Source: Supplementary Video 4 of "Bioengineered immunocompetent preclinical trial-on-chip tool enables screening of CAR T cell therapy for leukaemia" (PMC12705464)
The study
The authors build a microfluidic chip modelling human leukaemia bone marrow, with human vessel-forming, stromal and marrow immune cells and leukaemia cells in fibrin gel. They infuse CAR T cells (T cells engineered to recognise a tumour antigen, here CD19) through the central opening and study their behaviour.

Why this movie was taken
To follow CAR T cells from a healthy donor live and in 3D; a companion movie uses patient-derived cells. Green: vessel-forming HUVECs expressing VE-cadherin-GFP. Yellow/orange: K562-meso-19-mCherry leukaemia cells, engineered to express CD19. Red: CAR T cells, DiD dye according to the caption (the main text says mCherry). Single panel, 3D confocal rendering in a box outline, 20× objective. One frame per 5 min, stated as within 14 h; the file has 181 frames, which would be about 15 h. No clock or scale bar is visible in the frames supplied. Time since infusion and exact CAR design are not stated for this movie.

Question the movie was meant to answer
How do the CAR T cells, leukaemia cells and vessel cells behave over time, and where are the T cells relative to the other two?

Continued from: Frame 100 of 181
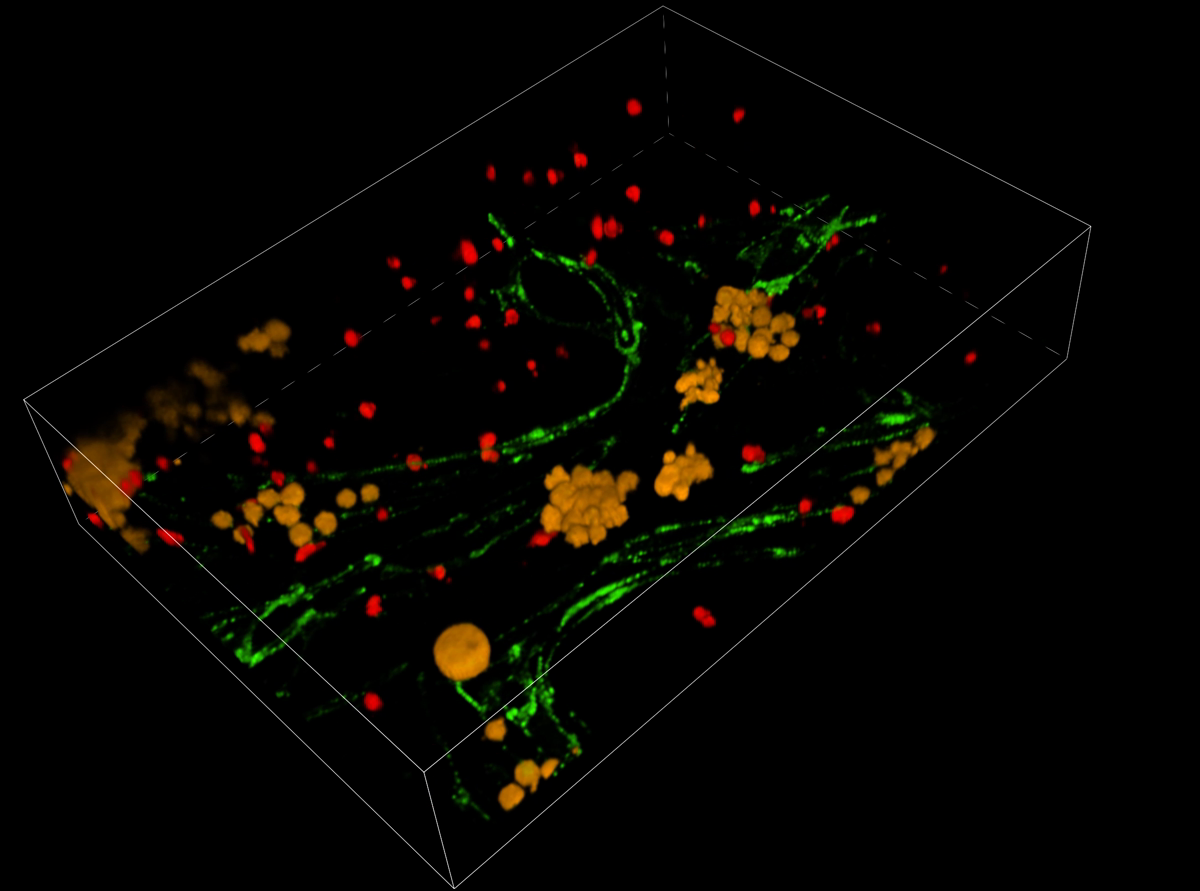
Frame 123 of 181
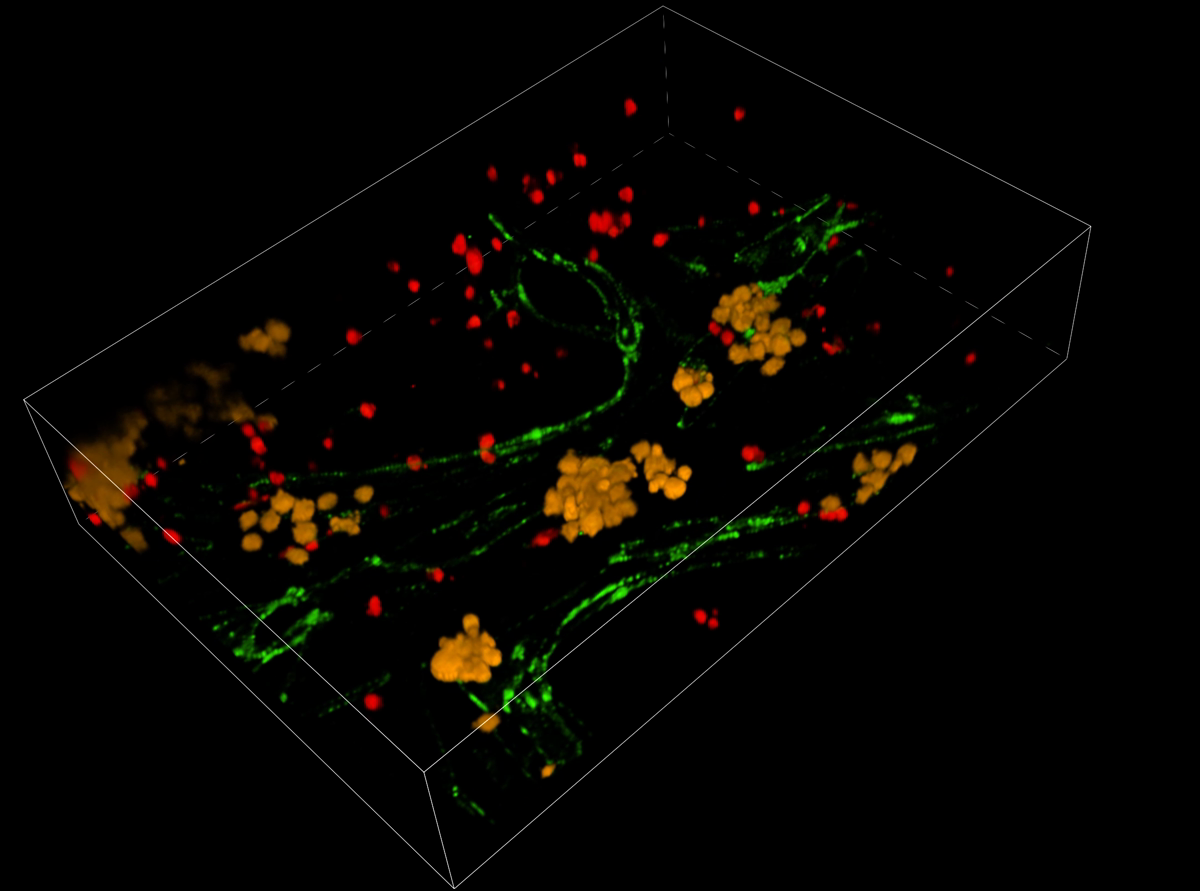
The loose cluster gives the best candidate for CAR killing so far. A lingering T cell presses on one K562 cell and stretches its front to within about a third of a cell width of the next. That neighbour, still round, breaks into small lobes within one 5-minute step at about 8 h 25 min. Such speed fits apoptosis after an earlier hit, though the hit is unseen. The T cell keeps its grip on the first cell, which stays round, but later splits into two or three small, fixed bodies, probably dying. The T cell beyond the lower vessel also breaks into three unequal pieces, far from any leukaemia.

The giant K562 cell, spherical since the start, puts out small nubs and within about 5 minutes is many-lobed, then keeps one large body with changing buds. Retained mCherry argues against lysis; apoptotic contraction or a failed multipolar division would fit. No CAR T cell visibly touches it. A giant cell in the patient-cell movie buds as abruptly at a similar time, so a trait of giant cells or imaging stress is possible.

The lowest cells dwindle with flat faces at the edge of the imaged volume, probably by leaving it. The small cluster below the upper one regains rounder lobes, so some blebbing may be reversible. The main vessels persist.

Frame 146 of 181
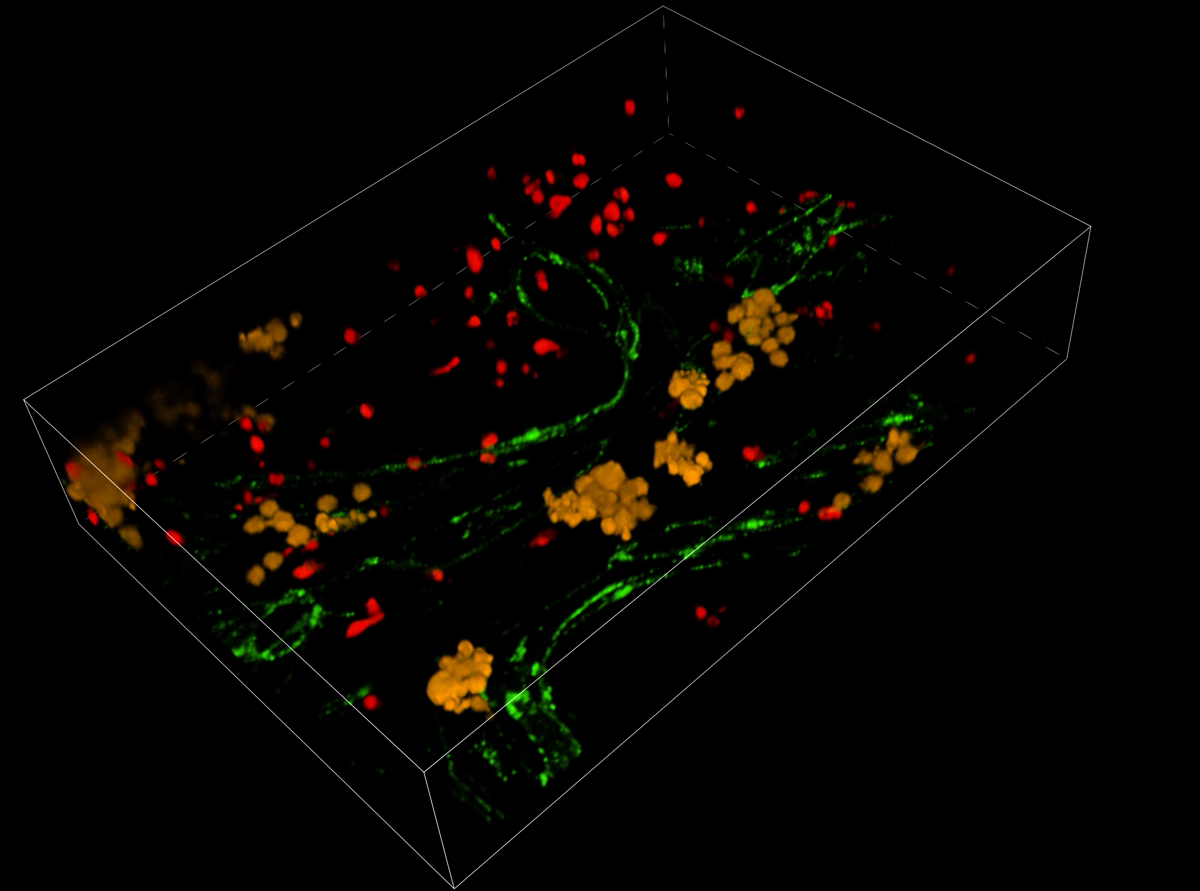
The K562 cell that the loose-cluster T cell has gripped for about two hours now breaks up: it turns lumpy and falls into lobes within the first 10 minutes, beside the T cell's small, fixed remains. Together with its neighbour's earlier fragmentation, this is the strongest case here for CAR killing, with two targets dying around one T cell, although no marker reports the hit. Their fragments then trail beyond round survivors for the rest of the interval.

The central K562 cluster roughens and sheds small lobes along one flank. Its edge CAR T cells stay by the vessel and never clearly grip that flank, so an earlier or hidden hit, secreted cytokines or stress from imaging all remain possible. The neighbouring lumpy group touches this cluster, then separates. The giant cell keeps its buds and mCherry throughout, which fits persistent cortical contraction or failed division better than rapid lysis. One of the lowest cells moves against it.

The upper cluster splits into two groups; its T cells dim in place, as fixed T cells do elsewhere, so dye bleaching is likely. Elongated T cells still patrol: one crosses the small vessel below the loose cluster and settles against a stationary T cell. The main VE-cadherin-lined vessels persist.

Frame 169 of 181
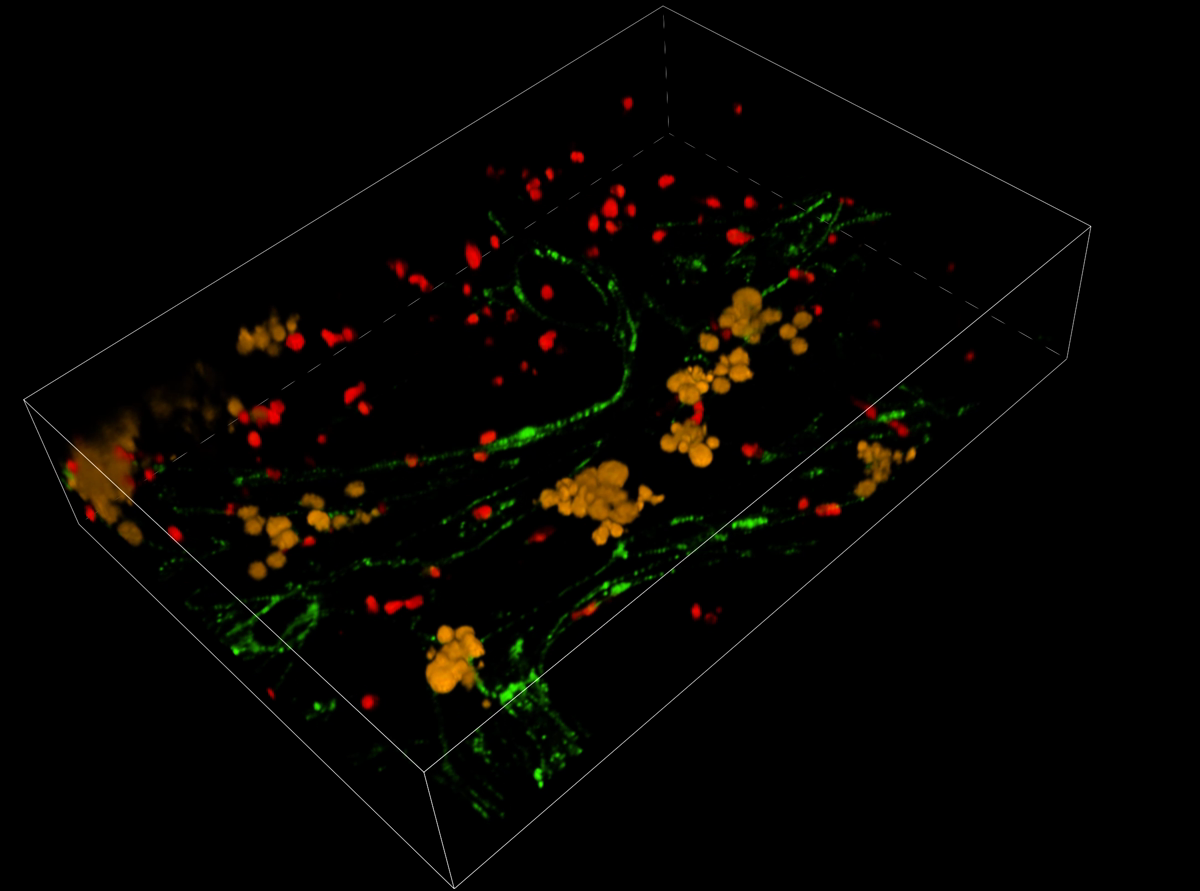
Death-like change is still spreading through the leukaemia cells, while CAR T cells keep making new contacts. The K562 group beside the far end of the lower vessel is mostly round at first but has become small and knobbly by the end, consistent with late apoptosis. Two T cells lie on the neighbouring VE-cadherin signal only at the end, so they are not shown to be the cause.

The central cluster drifts up against its fixed edge T cell, then away again without evident killing, which further supports anchoring; a wandering T cell arrives on the other side of that T cell and slows. The cluster's opposite flank sheds one round cell, which turns ragged within about half an hour before touching the cluster again, so dying cells may loosen before they fragment. One upper-cluster cell looks enlarged, through swelling or overlap.

A long T cell slips past the upper cluster, threads between the loosened K562 cells and, within about 45 minutes, wedges between two damaged groups; the two dim T cells already at the cluster stay. Another reaches the small K562 cluster at the far edge. An elongated T cell turns back along the lower vessel, overlapped by VE-cadherin, perhaps against or in its wall. Three others stay lined up near the loose cluster. The main vessels persist.

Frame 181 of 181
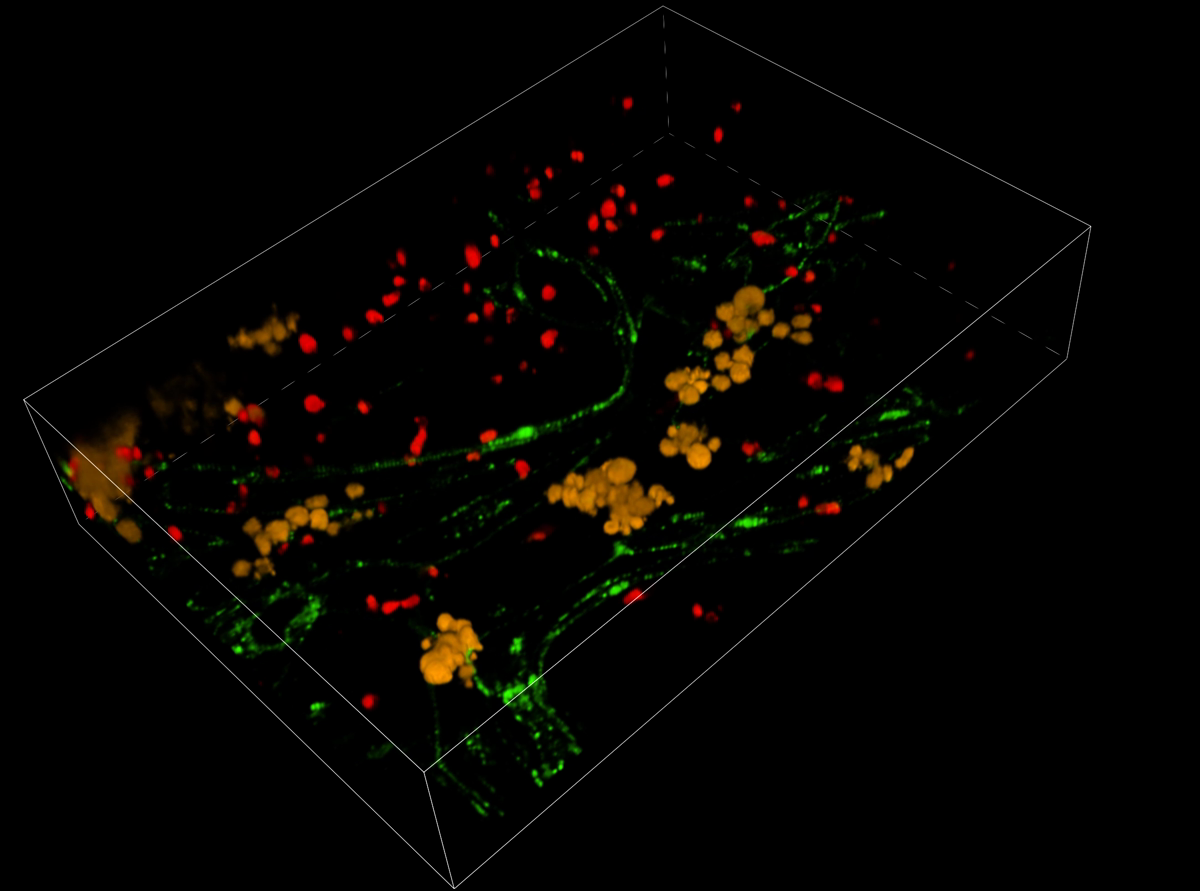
The system ends with CAR T cells still patrolling and much of the leukaemia uncleared. The T cell wedged between two damaged groups leaves within about 10 minutes, stretches past the central K562 cluster and continues toward the main vessel; it does not stop at any of these targets. The T cell on the lower vessel also moves off its VE-cadherin signal, making lasting enclosure in the wall less likely.

The central cluster's edge T cell still does not move, so it remains anchored or arrested. The newcomer beside it creeps about two cell widths toward the main vessel without touching the cluster. Other contacts end, as two T cells leave the lower-vessel region and another pulls back from the far-edge K562 group.

Death-like change continues: one outlying loose-cluster cell sheds small pieces and turns ragged within about 15 minutes, just after touching one of the small, fixed T cell bodies there. That is a possible third death around the same T cell, though a remnant may no longer be able to kill. The lower-vessel K562 group loosens into knobbly pieces. The giant cell and many round cells retain mCherry. Over the movie, CAR killing is likely in the loose cluster but unproven; the main vessels persist.

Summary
The chip places CD19-bearing K562 cells among endothelial vessels, and CAR T cells must crawl through this tissue to find them. By frame-number timing (15 h in total), the CAR T cells patrol from the first 35 minutes, often along vessels, and some stop at leukaemia clusters. Some contacts last hours, others end after minutes, and early ones bring no visible death. T cells in view rise from about fifteen to over thirty by 2 h 25 min and about sixty by the end, probably mainly by immigration. The number still moving stays near 12 to 20, so most of the increase is arrested cells. One solitary K562 cell is lost within 5 minutes at about 6 h, some 50 minutes after a T cell passed close by. From about 7 h, K562 cells in several clusters turn lumpy. At 8 h 25 min and 10 h 15 min, two K562 cells at one T cell fragment. The giant cell becomes many-lobed at about 8 h 55 min. Late on, clusters loosen, yet many cells stay round and keep mCherry. The main vessel paths remain traceable while VE-cadherin signal fades.

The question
The movie answers it partly. T cell behaviour is clear: they patrol, pause, hold and leave (frames 8–46), and a minority keep patrolling to the end (169–181). About 40% stay fixed for half an hour in the first hour, about 70% later. Their positions are mixed. At most about a dozen of sixty touch K562 cells in projection, notably at the upper cluster; others lie along vessels, and many gather beyond the vessel loop, away from visible leukaemia. K562 cells stay mostly round until about frame 78, then blebbing, fragmentation and loosening appear (78–181) without clearance. Endothelial cells keep their main paths; the fading of VE-cadherin says little about their health. CAR killing is likely in the loose cluster (frames 98–126) but not proven, and whether T cells are inside vessels is not shown, because there is no death or synapse marker, no CAR-negative control and no cross-section.

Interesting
1. Two K562 cells break up, 1 h 50 min apart, around one T cell in the loose cluster (frames 102 and 124), and that T cell itself splits into small fixed bodies between them. I am confident of the sequence, less of the cause. In other work, 4-1BB CARs make long contacts and CD28 CARs brief lethal ones (PMC11721525), so the CAR design matters. A caspase-3 sensor in the K562 cells and a death dye for both cell types would test killing and T cell death.

2. The giant K562 cell becomes many-lobed within about 5 minutes (frames 107–108) with no T cell touching it, and keeps its lobes for hours. A giant cell in the patient-cell movie, with a T cell against it, does the same about an hour later. Apoptosis, failed division of a polyploid cell or accumulated light stress could explain both. Image giant cells with a histone reporter, with and without T cells, at two light doses. Other K562 groups turn lumpy without a visible grip (frames 78–100), so add CD19-negative K562 cells and untransduced T cells.

3. VE-cadherin signal falls about sevenfold in area (frames 1 to 181), smoothly from the first frame and everywhere in the field, and equally in the patient-cell movie. Bleaching is the likely cause, though slow junction loosening is not excluded. Test with dextran leakage and fields imaged only at the start and end.

